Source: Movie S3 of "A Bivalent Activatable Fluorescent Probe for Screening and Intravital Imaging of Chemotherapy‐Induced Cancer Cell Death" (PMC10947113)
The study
The authors made Apotracker Red, a small cyclic peptide designed to become fluorescent when it binds phosphatidylserine exposed on the surface of dying cells. They test it in cultured cells, in drug screens and in mice with mammary tumours (MMTV-PyMT breast cancer model).

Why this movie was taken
It is part of the tests in living animals. If it is Movie S3, it is intravital spinning disk fluorescence microscopy of a mammary tumour, probably in a mouse given cisplatin about 72 h before the probe was injected into a vein. Green: EGFP in macrophages (cfms-EGFP). Red: Apotracker Red. Blue is not explained for this movie; it may be ECFP expressed by the mouse's cells (ACTB-ECFP) or a nuclear stain. Single merged panel, 21 frames; frame interval and scale are not given.

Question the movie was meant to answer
Where are the probe signal and the macrophages in the tumour, and how does each behave relative to the other over time?

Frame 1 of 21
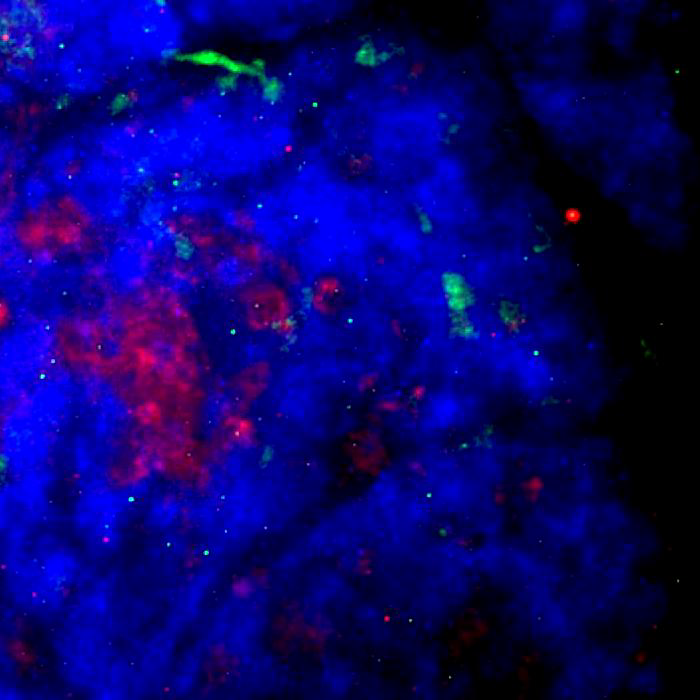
This is probably a living mammary tumour in a mouse treated with cisplatin about three days earlier. Carcinoma cells pack into lobules divided by stroma, where macrophages patrol. Healthy cells keep phosphatidylserine on the inner face of the plasma membrane. During apoptosis, flippases are inactivated and scramblases expose the lipid, which macrophages elsewhere are known to read as an "eat me" signal. Apotracker Red, delivered through the blood, should light up where it binds that lipid, so the movie can test whether macrophages come to dying cells, touch them or engulf them.

Death already appears patchy: the probe fills one broad, uneven area inside the tumour mass, while much of the surrounding tissue, carrying the unexplained third label (perhaps ECFP), has little. Beside that area, some roughly cell-sized bodies have brighter rims, as expected for surface binding, although probe trapped in necrotic or poorly drained tissue could add to the diffuse patch. EGFP macrophages are sparse and mostly outside it. One stretches along a cleft between lobules, probably in stroma; others are compact near the tumour margin. A faint EGFP-positive cell abuts a probe-rimmed body, with both signals overlapping at its edge. That could be contact, early uptake or cells stacked in depth; one frame cannot decide.

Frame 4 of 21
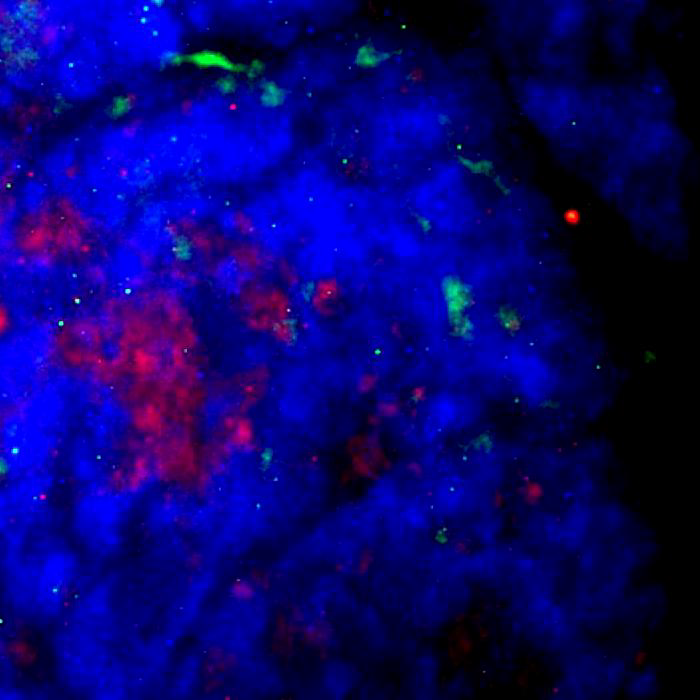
The macrophages now separate into settled and mobile cells, while the dying tissue hardly changes. Near the tumour margin, an EGFP-positive cell appears as a compact body, shifts slightly along the edge, then stretches into a thin, branched form by this frame. That fits amoeboid crawling, with actin-driven protrusion through loose matrix. It may be the curved cell seen nearby at the start, or a cell rising into focus. Because the cfms promoter is also active in monocytes, it could be a recent recruit. It does not head for the main probe patch, so this looks more like patrolling than homing.

The larger macrophages stay put. The faint EGFP-positive cell beside the probe-rimmed body changes outline but keeps its place, making lasting contact more likely, without visible engulfment. The rim itself is less distinct, through membrane breakdown or focus drift. A compact macrophage near the margin keeps probe signal overlapping it throughout, possibly ingested debris. The main probe patch stays stable, as expected for bound or trapped probe.

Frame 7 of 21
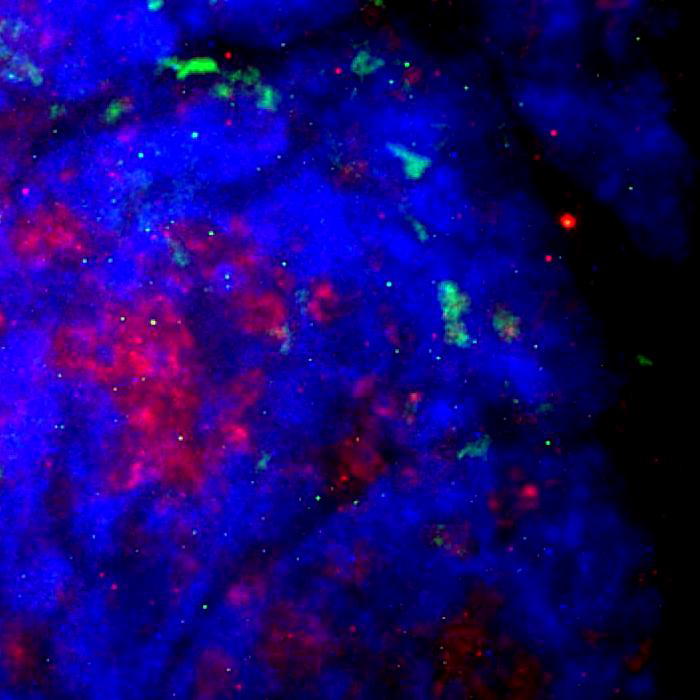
One macrophage is now migrating inward from the tumour margin, while its neighbours mostly remodel in place. The thin, branched cell moves steadily away from the margin, more than its own length by this frame. It first draws out, then gathers into a broad body with a pointed process extended ahead, consistent with actin-driven protrusion followed by contraction of the rear. This goes beyond the edge patrolling I described, but its path does not aim at the main probe patch. A weak probe-positive cluster lies less than one cell length ahead, perhaps by chance. The stromal macrophage shortens and thickens as it withdraws a long process along the cleft.

The dying tissue itself has not changed. Probe signal looks stronger in this frame, but it rises by the same amount in bright and moderately labelled tissue while EGFP and the third label hold their levels. That is a step in the displayed probe level, not a wave of death, and it lifts faint probe-positive bodies into view. The whole tissue jolted in the previous frame, perhaps with breathing, and smeared the probe-rimmed body; it is distinct again, so membrane breakdown is unlikely. The faint EGFP cell still lies beside it, without visible engulfment.

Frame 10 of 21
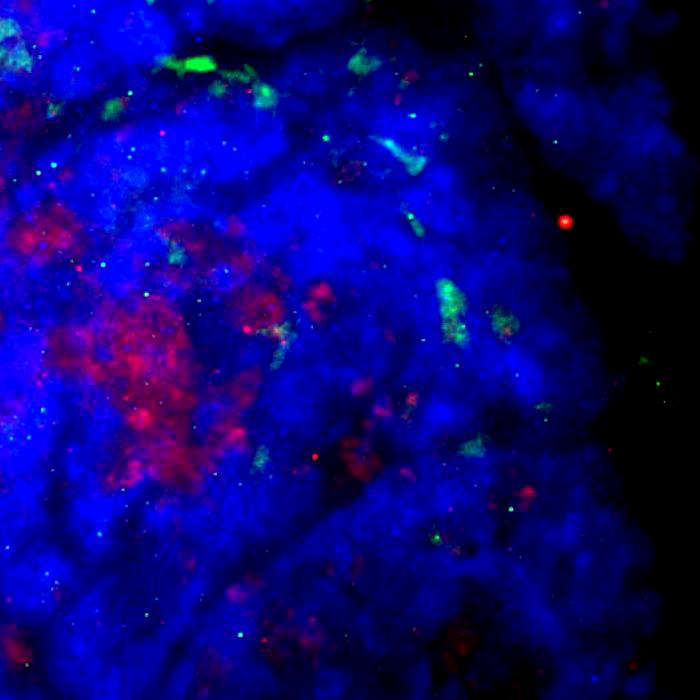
The macrophage beside the probe-rimmed body is reaching along the dying cell's edge. Its EGFP-positive body lengthens and becomes clearer, and a side arm grows under the rim, with probe and EGFP overlapping along it. An EGFP patch between this body and its probe-positive neighbour fades meanwhile, so the macrophage may have redistributed its processes. This fits probing of exposed phosphatidylserine, or nibbling of membrane fragments, but no cup closes and the rim persists; overlap in depth remains possible.

The migrating macrophage stretches into a thin, straight process while its rounded rear barely follows. Its front is probably advancing through a narrow gap before the rear releases, so progress slows, still without a clear turn toward the main probe patch.

That patch keeps its place, and small EGFP cells at its borders remain local. The displayed probe level drops back everywhere in one step, just as it rose, and leaves the bodies labelled as they were before. Neither step therefore reports phosphatidylserine exposure, and the drop is not clearance. The faintest bodies sink below view again without having gone.

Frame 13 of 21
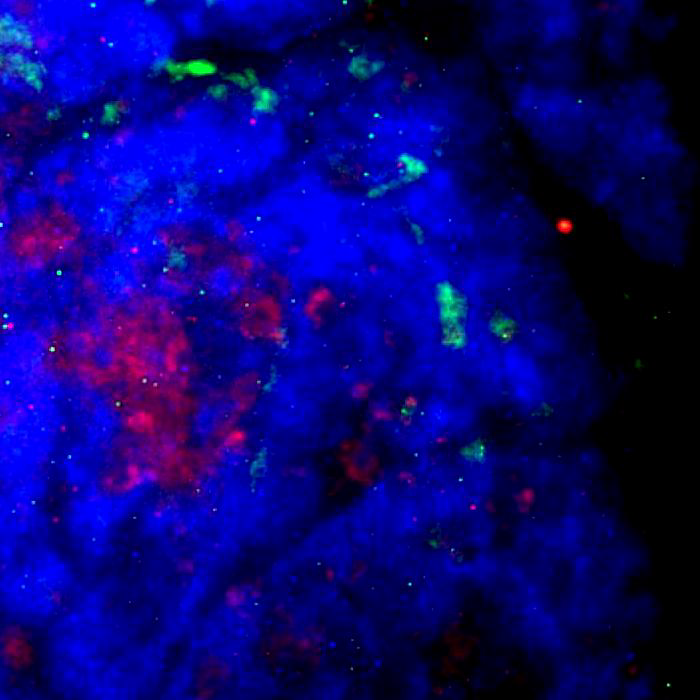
The migrating macrophage is changing direction rather than squeezing onward. It pulls its straight process back, gathers into a compact, forked body, then sends a new process deeper into the tumour at a steep angle to the old one, while the cell body hardly moves. I earlier read the old process as an advancing front, but it now looks like an exploratory protrusion that failed to hold. Probably one actin-rich front collapsed and another took over. The new tip comes close to the weak probe-positive cluster, while the main patch is still several cell lengths away. The cell may be sampling a local target, but one turn does not show homing.

The EGFP beside the probe-rimmed body divides. Part stays faintly at the rim, while the longer part shifts away and comes to lie against a neighbouring probe-positive lobe of the main patch, about one dying-cell width off. A macrophage, or a large process of one, has probably moved from one dying target to the next. The dying cell keeps its sharp rim, so brief probing is more likely than engulfment. A second process entering the focal plane could look similar.

Elsewhere, the EGFP already touching a small probe-positive body becomes clearer, and the main patch stays put.

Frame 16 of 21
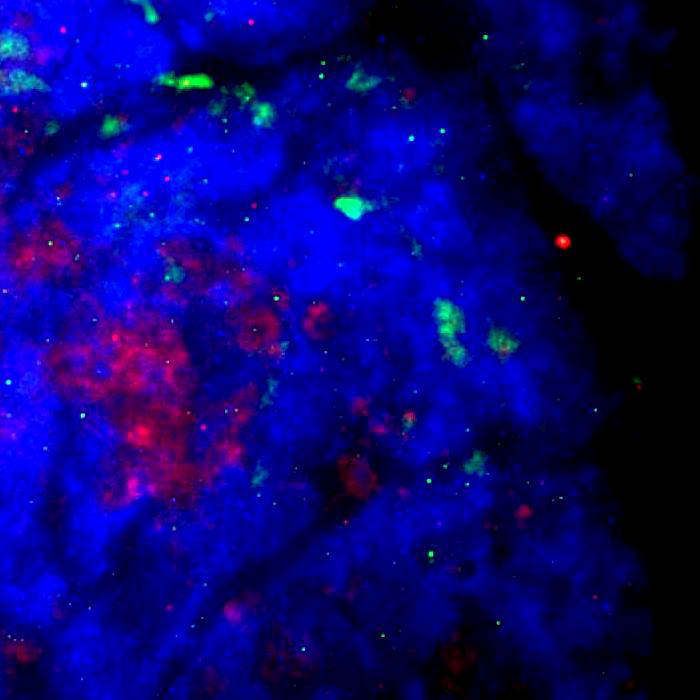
The migrating macrophage now commits to its new direction and arrives at a probe-positive target. This time the protrusion holds and the cell body follows it: EGFP first concentrates at the process tip, leaving a fainter, nearly separate rear, then gathers into a bright, rounded body with a thin tail shrinking behind. Probably the front gained enough adhesion or confinement for actomyosin contraction to push the nucleus and cytoplasm forward. The advancing body comes up against the weak probe-positive cluster and overlaps its near edge by this frame. The cluster has kept its place in the tissue since the start, so the macrophage came to it. One arrival cannot separate attraction from chance, and the main patch remains far off.

The EGFP that left the probe-rimmed cell stays stretched along the nearby lobe of the main patch, first brightening and then dimming. The tissue drifts steadily, which explains much of the other apparent displacement. A large resident macrophage narrows at its middle, and a slender one beside the main patch becomes compact. EGFP remains against the small probe-positive body, supporting lasting proximity, but fades at the rimmed cell. Neither target is visibly engulfed or cleared.

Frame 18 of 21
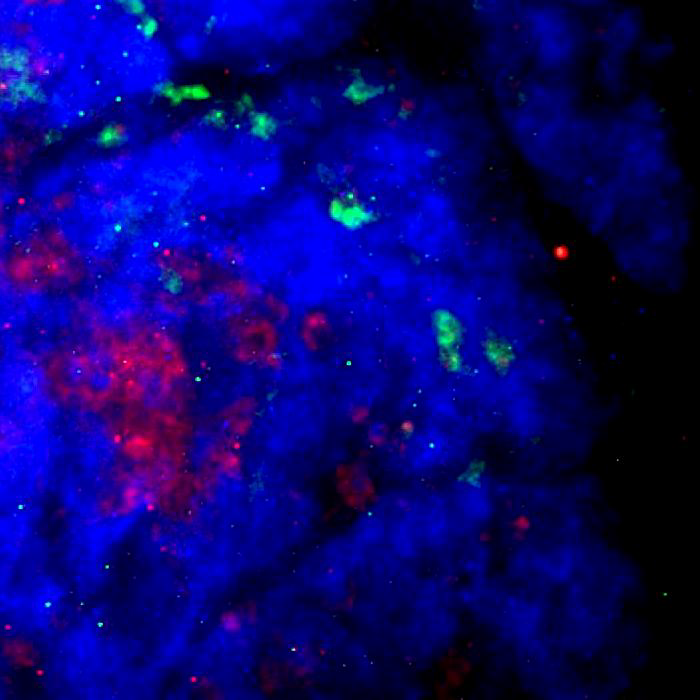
The migrating macrophage has stopped against the weak probe-positive cluster. Once I allow for the drift that carries all the tissue, its body makes no clear forward gain. Instead it draws in what remains of its tail and broadens, and by this frame a second lobe rises along the cluster, leaving a shallow hollow that faces the probe signal. EGFP and probe overlap most here. Macrophages in other systems engulf corpses with spread protrusions that wrap the target (PMC7262594), so this could be an early cup. It could equally be a protrusion testing an opening, or cells stacked in depth; nothing closes around the cluster.

The stromal macrophage kinks and thins at its middle but keeps its place in the cleft. EGFP grows fainter at the probe-rimmed cell, at the lobe of the main patch and in two unrelated slender macrophages, all in the same few frames. Separate cells dimming together suggests that this part of the tissue is sliding out of the focal plane as it drifts, more than that each macrophage is withdrawing. EGFP around the small probe-positive body also shrinks, now mostly overlapping it, so uptake cannot be told from stacking. The main probe patch is unchanged, with no visible clearance.

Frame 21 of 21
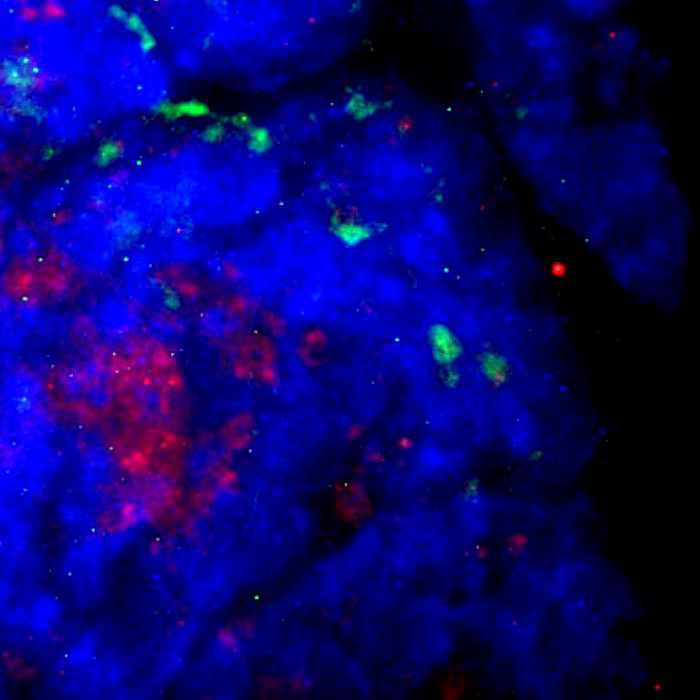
The migrating macrophage gives up the lobe it had raised but stays against the probe-positive cluster. Early in this interval the lobe withdraws and the hollow is lost; the body then flattens into a wedge with fine points, one beside the cluster, while only keeping pace with the tissue drift. Probe signal in the cluster persists, so a cup, if that is what it was, did not lead to visible uptake. The movie ends with the cell still beside this small target, far from the main patch.

A larger macrophage toward the tumour margin gathers into a compact oval as its other end fades to a scrap, consistent with rear retraction or part of it leaving focus. In the cleft, a fine EGFP-positive strand that had been interrupted again links two stromal macrophages, a possible process contact.

The small probe-positive body loses its EGFP but keeps its probe signal, so uptake there is less likely. EGFP beside the probe-rimmed cells also disappears, and the smaller rimmed cell dims. These losses continue together in the same region, so depth drift may explain them as well as macrophages leaving. The main patch persists. Over the movie, macrophages patrol, touch probe-positive bodies and reshape, largely outside stable dying tissue, without proven homing or engulfment.

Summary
Dying cells expose phosphatidylserine, which Apotracker Red is designed to mark and macrophages elsewhere are known to recognise. In this tumour, probably treated with cisplatin, death was already patchy at frame 1: one broad probe-positive area, with rimmed cell-sized bodies beside it, persisted to frame 21. Brightening in frames 7–8 was a uniform step in the displayed probe level, not biology.

Most EGFP macrophages kept their positions and reshaped. One became clearly visible near the margin by frame 2, moved inward by frame 7, and pulled back a protrusion around frame 12. Its new process approached a weak probe-positive cluster in frame 13 and touched it by frame 14; the body followed by frame 16. A lobe rose along the cluster in frame 18 and withdrew, and the cell stayed beside it to frame 21. EGFP at the larger rimmed body divided around frames 11–12, and one part came to lie against a lobe of the main patch by frames 13–15. EGFP there and in nearby cells then faded together, probably partly by drift in depth.

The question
The movie answers partly. Location is clear: probe signal occupies a broad area and scattered bodies, while EGFP covers under 1% of the broad area in every frame and about 3–4% of the tissue outside probe-rich areas. Behaviour is also clear: probe-positive structures move with the tissue, whereas macrophages reshape, one migrates to a weak probe-positive cluster, and another probably shifts between dying targets.

Their functional relationship stays unresolved. One macrophage overlaps probe throughout, and the migrating one reaches and stays at a weak target, but I saw no cup closure or clearance. Without depth, frame interval or scale, contact, uptake and overlap cannot be separated, and neither homing nor a clearance rate can be established.

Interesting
1. The migrating macrophage turns, reaches a weak probe-positive cluster and stops there (frames 12–21), with a brief hollow facing it in frame 18. It may have sensed a local dying cell, or met a physical barrier. Adjacency is fairly certain; attraction and cup formation are speculative. Track many macrophages in 3D against randomised targets, with and without blocking find-me signals.

2. A macrophage near the margin overlaps probe signal from frame 1 to frame 21. It may hold previously ingested apoptotic material: in inflamed mouse lungs, phagocytic macrophages became labelled by the related probe Apo-15, attributed to uptake of labelled cells (PMC7423924). Its own exposed phosphatidylserine or stacking could also explain it. Persistence is clear; uptake is moderately plausible. Use z-stacks, a phagosome or lysosome marker and a viability dye.

3. The broad dying area keeps its signal with few visible macrophages inside. Clearance may be limited by poor access or engulfment, or probe may be trapped in necrotic tissue. I am confident of the pattern, not the cause. Compare a non-binding peptide, caspase and vessel staining, and macrophage staining in cleared tissue, including untreated tumours.

